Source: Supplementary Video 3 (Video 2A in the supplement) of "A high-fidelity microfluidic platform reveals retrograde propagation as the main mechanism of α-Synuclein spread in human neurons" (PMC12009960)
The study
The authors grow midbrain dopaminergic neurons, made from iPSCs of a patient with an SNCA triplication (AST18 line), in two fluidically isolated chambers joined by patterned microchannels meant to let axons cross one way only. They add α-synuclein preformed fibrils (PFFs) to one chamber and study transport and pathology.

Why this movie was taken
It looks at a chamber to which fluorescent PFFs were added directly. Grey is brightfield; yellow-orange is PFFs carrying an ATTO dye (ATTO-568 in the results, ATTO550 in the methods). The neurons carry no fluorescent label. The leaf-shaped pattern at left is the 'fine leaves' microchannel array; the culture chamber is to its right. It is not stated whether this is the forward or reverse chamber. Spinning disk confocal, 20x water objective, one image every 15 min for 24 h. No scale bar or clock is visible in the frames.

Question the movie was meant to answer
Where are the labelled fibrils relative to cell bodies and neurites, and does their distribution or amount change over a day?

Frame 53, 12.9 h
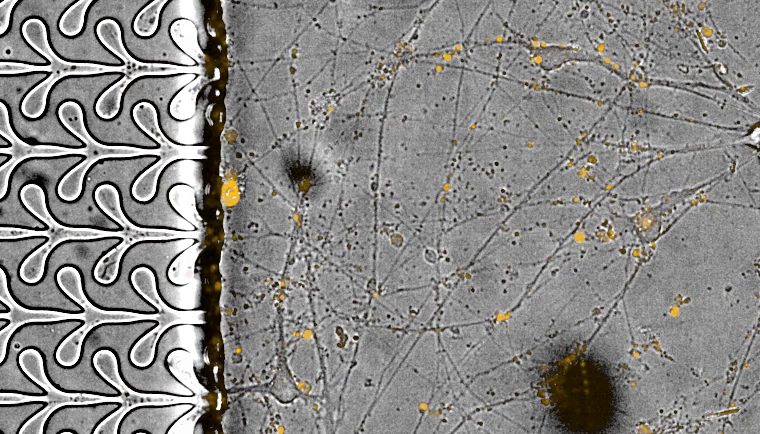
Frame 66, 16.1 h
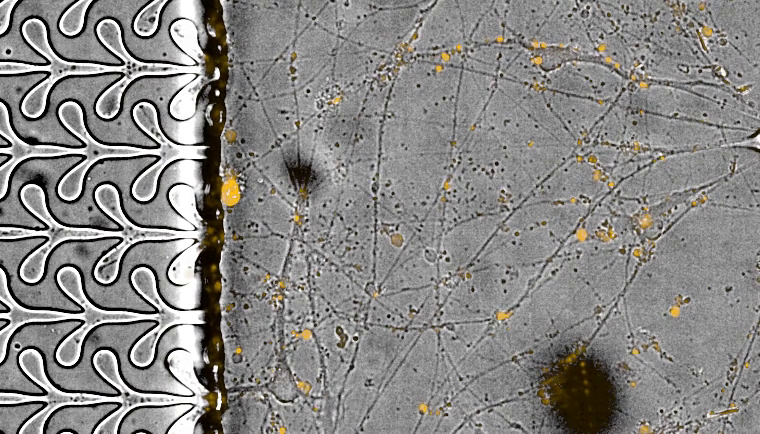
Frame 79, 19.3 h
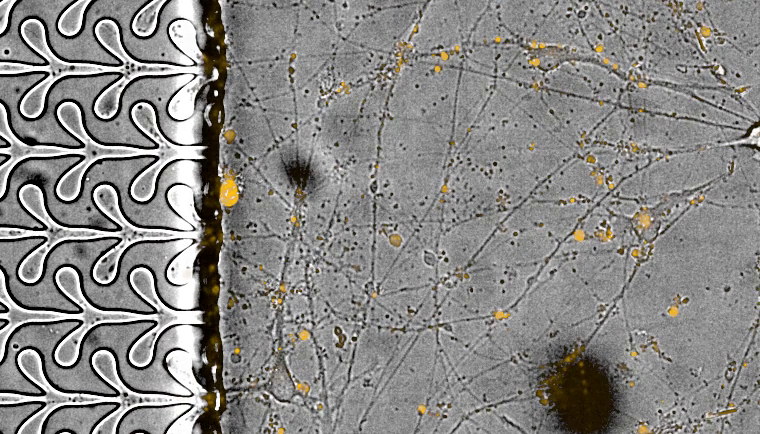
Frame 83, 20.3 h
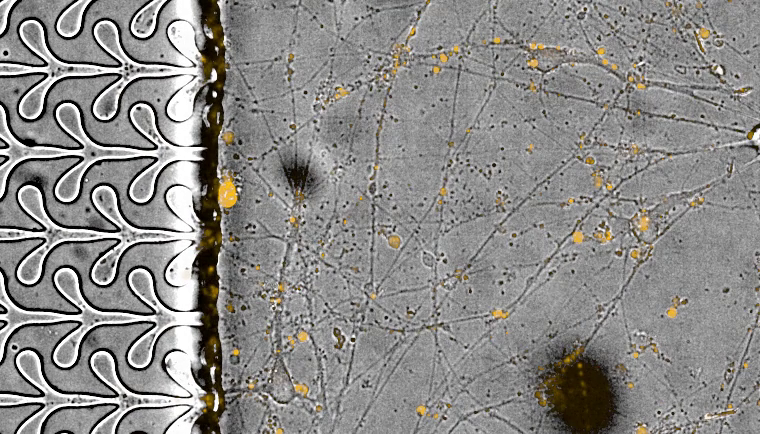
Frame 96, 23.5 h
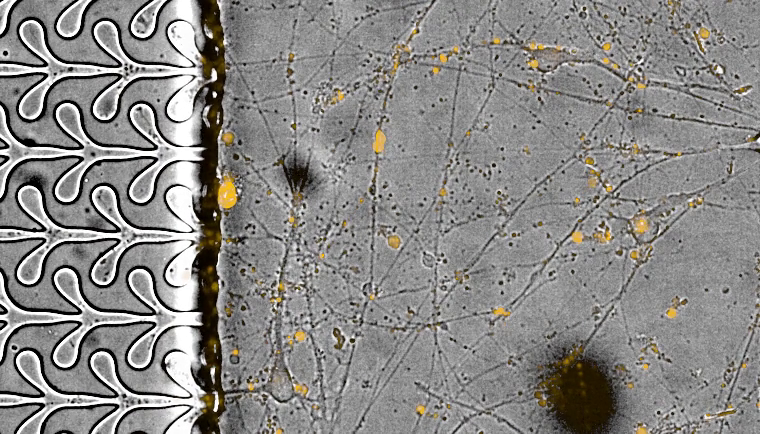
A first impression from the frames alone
Neighbouring parts of one route become PFF-positive in sequence over about eight hours. PFF signal appears on the granular clump from about 13 h, in the nearby crossing toward 16 h, along the outgoing neurite from about 17 h, along the thin branch by about 19.3 h and as a large deposit near the branch at 21-23 h. Most other sites had levelled off by about 8 h, so this is a late, local and ordered event. Inference: a slow bulk movement of fibrils along connected processes, or fibrils carried on the membrane of growing or sliding neurites. It is far slower than fast vesicle transport, although pauses between fast runs could average to such a rate. Independent local arrivals could also look ordered by chance.

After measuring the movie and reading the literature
A fibril-labelled process extends across the culture chamber
In one event in one field, fluorescent α-synuclein fibrils appeared in order along one route over about five hours, and the last stretch was a thin process not visible there for the previous 17 hours, so a growing or newly arrived neurite probably carried some of the signal in.

This is one event in one field, and the tests that would settle its cause (membrane label, washout of free fibrils, z-stack) cannot be run on this material.

The first reader noticed that labelled α-synuclein fibrils reached neighbouring parts of one route in order. The overlay hides weak fluorescence, so I used the fluorescence-only version of the same field. The ordered event is real. Between about 15 and 20 h a line lights up from the top edge, through a crossing, down a thick neurite, then away from it to the lower left. Late onset is seen in 32 of 35 segments, against a median 25% on control paths. Order is moderate in 8-px segments (rho 0.53) and strong in longer ones (0.86-0.94). Focus and brightness do not step.

Three details change. The granular clump was labelled from the first frame and is not the source. The advance takes about five hours, not eight. The large late deposit first appears beside an already labelled neurite and has no body in brightfield, so it is probably a separate aggregate from the medium.

The informative part is the final stretch. Brightfield shows no line there for 17 h, although the same measure finds two known thin neurites throughout. A thin beaded line then appears with the first faint fluorescence, a larger change than at about 99% of random clear-ground sites. It is dark in red, where added fluorescence brightened clear ground. Later its red dip fades, as masking by bright overlay would cause, so its persistence is not independently shown.

What is inferred: a fibril-carrying process, probably an axon, grew in along existing neurites, crossed open ground and then filled (about 55%). Against this, no growth cone is resolved, the stretch appeared within 15-30 min, and speed is poorly fixed (29 µm/h on the lower part, 53 µm/h overall with an interval of 39-320). An old process pulled sideways or lowered into focus, or one too thin for brightfield and filled by transport, remains possible. Whether the fibrils lie on the surface or inside is unknown.

The paper partly covers this. Fig. 2 marks this neurite as gaining puncta later, and the Discussion cites the video for puncta followed by more on the same axon, explained by transport within it. It gives neither the order nor the new line. Earlier work reports axonal transport of fibrils and nanotube transfer; I found no report of fibrils arriving on an extending axon. The finding is a caution about one movie, not yet a general mechanism.

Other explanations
1. Transport (fast runs with pauses, or slow component) along wholly pre-existing processes, the paper's reading: about 22%. For: continued brightening, immobile puncta, and the paper's fast puncta at 1.1-1.25 µm/s, too fast for 15-min frames. Against: no brightfield line for 17 h where the same measure finds known thin neurites; a thinner process cannot be excluded.
2. An existing process pulled sideways, unzipped from the thick neurite or lowered into the focal plane at frames 70-71: about 16%. For: abrupt appearance and bead shift. Against: upper segments brightened from frame 62, and no field-wide focus step, which does not exclude a local one.
3. Independent arrivals that look ordered by chance: about 3%. Against: 91% late segments versus a median 25%, and rho 0.94 at 40 px, p=0.003.
4. Glial or migrating-cell protrusion, or nanotube-like bridge: about 4%. No markers, no evidence either way.
The late deposit is probably a separate aggregate from the medium (about 70%), because it starts beside the neurite with no brightfield body. The paper's swelling from accumulated puncta is the alternative.

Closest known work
Nearest: PMC12009960 (source, opened). Same movie; late puncta on this very neurite and more puncta following on the same axon, attributed to transport within it. Left as new: the onset order along the route and the new brightfield line on its last stretch.
PMC4789229 (opened in passages): α-syn fibrils move both ways in mouse axons in microfluidics; earlier work by the same group assigned slow component b kinetics. Same cargo; the passages read give amounts and kinetics, not a growing process.
PMC13121836 (opened in passages): α-syn aggregates pass from neuronal cells to microglia by tunnelling nanotubes. Thin processes as carriers, but other cells and scale.
Abstract only: PMC5719970, PMC8291706, PMC8527836 (nanotube transfer), PMC10492778 (limited network transfer), PMC7837481 (PFFs tend to adhere to the cell surface). None of these abstracts describes a PFF-labelled neurite extending.

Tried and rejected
- Focus, gain or brightness step: none at frames 66-76.
- Drift: corrected by chained local registration; a first attempt failed on a software argument.
- Overlay making a false dark line: opposed by the deposit test; the field-wide version was unhelpful.
- New line made by only one or two beads: rejected by the median-along-line test.
- Blank earlier brightfield from lack of sensitivity: rejected for neurites of the two known kinds tested.
- Order produced by dependent neighbouring segments: still ordered at 16, 28 and 40 px.
- Moving bolus: upstream keeps its signal.
- Clump as source: labelled from the start.
- Half-maximum onsets: mixed arrival with later filling; first-departure onsets used instead.
- Searches on growth, nanotubes and slow transport found no PFF-carrying growing axon; the growth-rate search gave no usable value.

